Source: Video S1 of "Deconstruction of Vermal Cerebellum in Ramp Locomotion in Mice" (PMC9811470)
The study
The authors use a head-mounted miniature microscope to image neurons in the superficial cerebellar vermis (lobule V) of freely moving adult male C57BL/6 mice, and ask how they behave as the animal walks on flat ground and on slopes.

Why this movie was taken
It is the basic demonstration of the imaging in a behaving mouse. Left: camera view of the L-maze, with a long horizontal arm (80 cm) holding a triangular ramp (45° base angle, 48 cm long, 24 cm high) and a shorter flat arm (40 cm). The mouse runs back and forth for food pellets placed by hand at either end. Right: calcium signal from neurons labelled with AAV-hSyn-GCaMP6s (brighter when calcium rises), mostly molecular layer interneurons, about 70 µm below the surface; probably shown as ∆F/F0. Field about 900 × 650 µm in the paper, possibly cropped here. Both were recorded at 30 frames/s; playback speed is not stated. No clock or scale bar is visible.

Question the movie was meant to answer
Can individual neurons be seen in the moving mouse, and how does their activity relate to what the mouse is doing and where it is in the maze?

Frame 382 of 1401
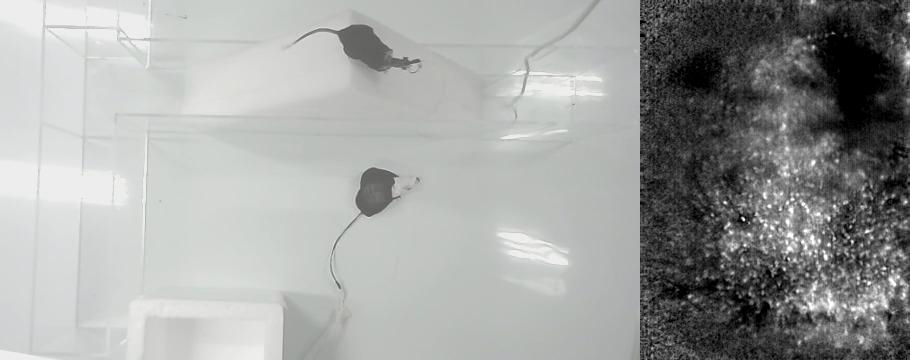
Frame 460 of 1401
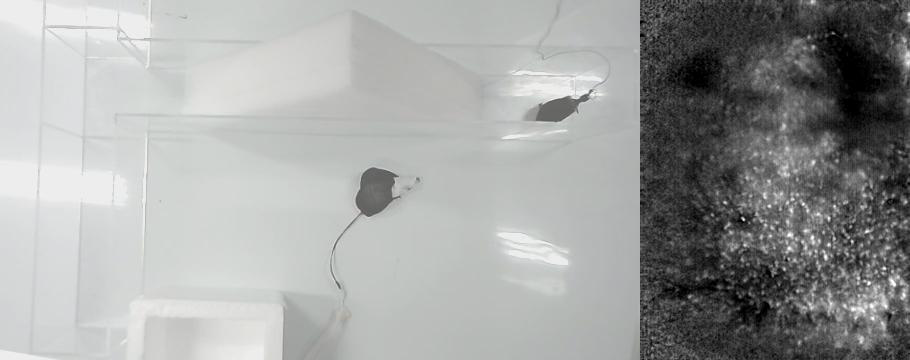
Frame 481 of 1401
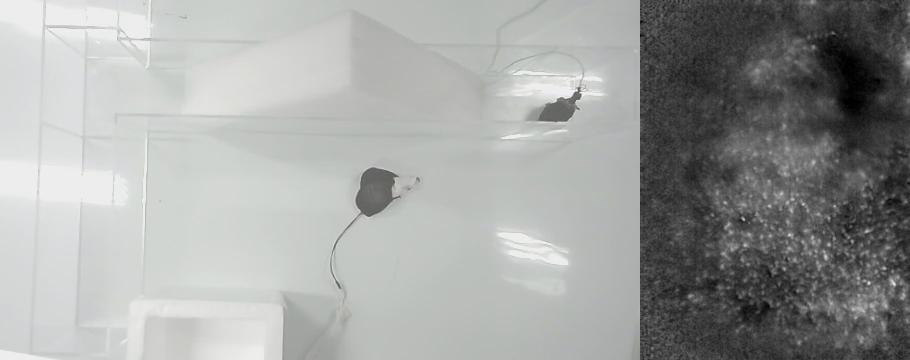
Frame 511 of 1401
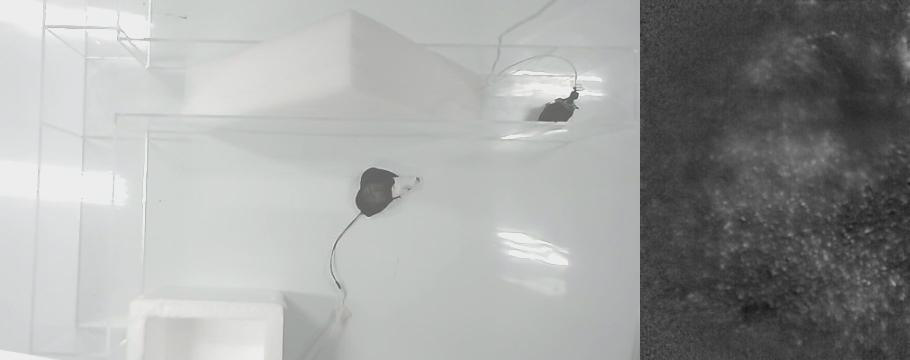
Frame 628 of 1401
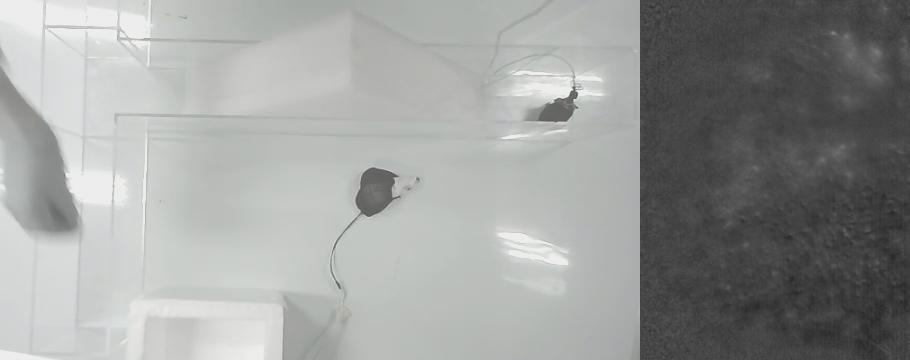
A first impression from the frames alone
The arched group hands over to other groups at the crest in both headings. Frames: the arched group is strong late in both climbs (360, 1119) and weaker once the head and forelimbs pass over (382, 1129), while the other groups strengthen. Repetition in opposite headings argues against an allocentric direction signal. Inference: groups could be selective for hindlimb propulsion versus forelimb braking, or for pitch. The study concerns slope walking, so slope-related cells may already be reported; the abrupt spatial exchange is the point of interest. Cell-free areas change in the same step, so tilt of the brain or focal plane is a strong rival.

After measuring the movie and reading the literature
Cerebellar glow pattern switches at the ramp crest
In both of two runs, one in each direction, the glow pattern in a mouse's cerebellum changed as it went over the top of a ramp, but the 'arched group' mostly lost background glow rather than active cells, and slope-related cells are already the source paper's main result.

The tests that would settle the cause cannot be run: there is no calcium-insensitive channel, raw fluorescence, force or inertial record, and only two crest crossings in one mouse. The other two movies have no behaviour view.

What is seen is solid. As the mouse tips over the ramp, the arch dims and the patch and corner brighten, in 2 of 2 crossings with opposite headings. The change maps correlate at 0.87, and what is left after rescaling correlates at 0.93. The switch is centred on frames 375 and 1129 and takes 18-24 frames. The image moves at most 0.15 pixels.

The reading as groups of cells handing over is only partly supported. Every frame has nearly the same mean brightness in all three movies, so a gain in one place appears as a loss elsewhere. In the arch, the local background fell in both laps around 27 of 41 cells, but only 10 cells fell against their own background and 7 rose. The arch is therefore mostly losing glow; its cells do not switch off as a group. They can be seen to fall at rest, so the measure works.

In the corner 28 of 41 cells rose, and in the patch 11 of 17. I do not claim a cell-level regional grouping from this, because it vanished once background change and cell brightness were removed, though that step may also remove real signal. Cell-by-cell change did survive, repeating across laps at 0.84. Over the whole field 202 of 594 cells rose in both laps, 45 fell and none moved oppositely.

Other measurements also count against a clean slope signal. The corner-to-arch ratio stayed high on flat ground after lap 2 (2.0-2.1, against 1.8-1.9 downhill and 1.3-1.4 uphill), a similar change appears in part near frame 220, and every region dips slightly before the crest. Order in the run, speed, slow calcium build-up and focus all remain possible contributors. Propulsion, braking and pitch are untested.

The source paper already reports heading-independent uphill, downhill and peak cells (Figs 2-5) and marks the corner group in a downhill frame (Fig 3A). It describes the cells as intermingled and subtracts background. Its average is higher uphill (S5), which my count does not match. What is left is a patchy background change, seen twice in one mouse and possibly optical.

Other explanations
Tilt or focal shift: for, background changes in the same step, every region's soma contrast dips slightly just before the crest, no reference channel; against, <=0.15 px shift, a smooth quadratic field explains only 10% of cell changes, pattern outlasts the slope. As main cause 0.15; as contributor to the glow about 0.4.
Order in the run, slow calcium build-up or speed: for, post-crest pattern persists on flat, 202 rose v 45 fell, a partly similar map at frame 220; against, the step sits at the crest in both laps. 0.2 as main cause of the persisting pattern; speed not measured.
Zero-sum display alone: for, pinned mean in 3 of 3 movies; against, an offset cannot reorder regions, residuals repeat at 0.93. 0.05 alone; contributes to the appearance of handover.
Blood volume: dark and left areas darken with movement; untested; 0.1 as main cause of the glow step.
Allocentric heading: against, same sign of change in the two opposite headings.

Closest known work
PMC9811470 (source, opened): nearest. Same task and cell type; heading-independent uphill, downhill and peak cells; corner group arrowed in Fig 3A. Left as new: only the description of a patchy background change at the crest, seen in 1 mouse at 2 crossings and not shown to be neural.
PMC3411825 (opened, passages): two-photon, lobule IV/V, head-fixed; locomotion raises granule-cell and interneuron activity; in the passages read, no slope.
PMC6989121 (opened, passages): miniscope on lobule V Purkinje cells in free mice; a subset responds during rearing; no ramp in the passages read.
PMC6338468, PMC5489315, PMC9075952 (abstracts only): neuropil patterns in one-photon striatal imaging; vermis Purkinje cells and head/body motion.

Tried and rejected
Lateral motion: <=0.15 px. Duplicate kept frames: none. Saturation: 653 of 676 spots kept. Gain/offset only: leaves repeatable residuals. Smooth tilt field: 10% of cell changes.
Tests that went against my first reading: regional enrichment of rising cells in corner and patch vanished after removing background and amplitude, so I withdraw it as a cell-level claim; the pattern does not revert on flat; pseudo-crest at frame 220 partly matches; soma and background changes correlate 0.27-0.34; 202 rose v 45 fell, against the paper's uphill majority; all regions dip just before the crest.
Cannot be run: reference channel, raw fluorescence, force or inertial data, many laps, crest timing in S2 and S3.

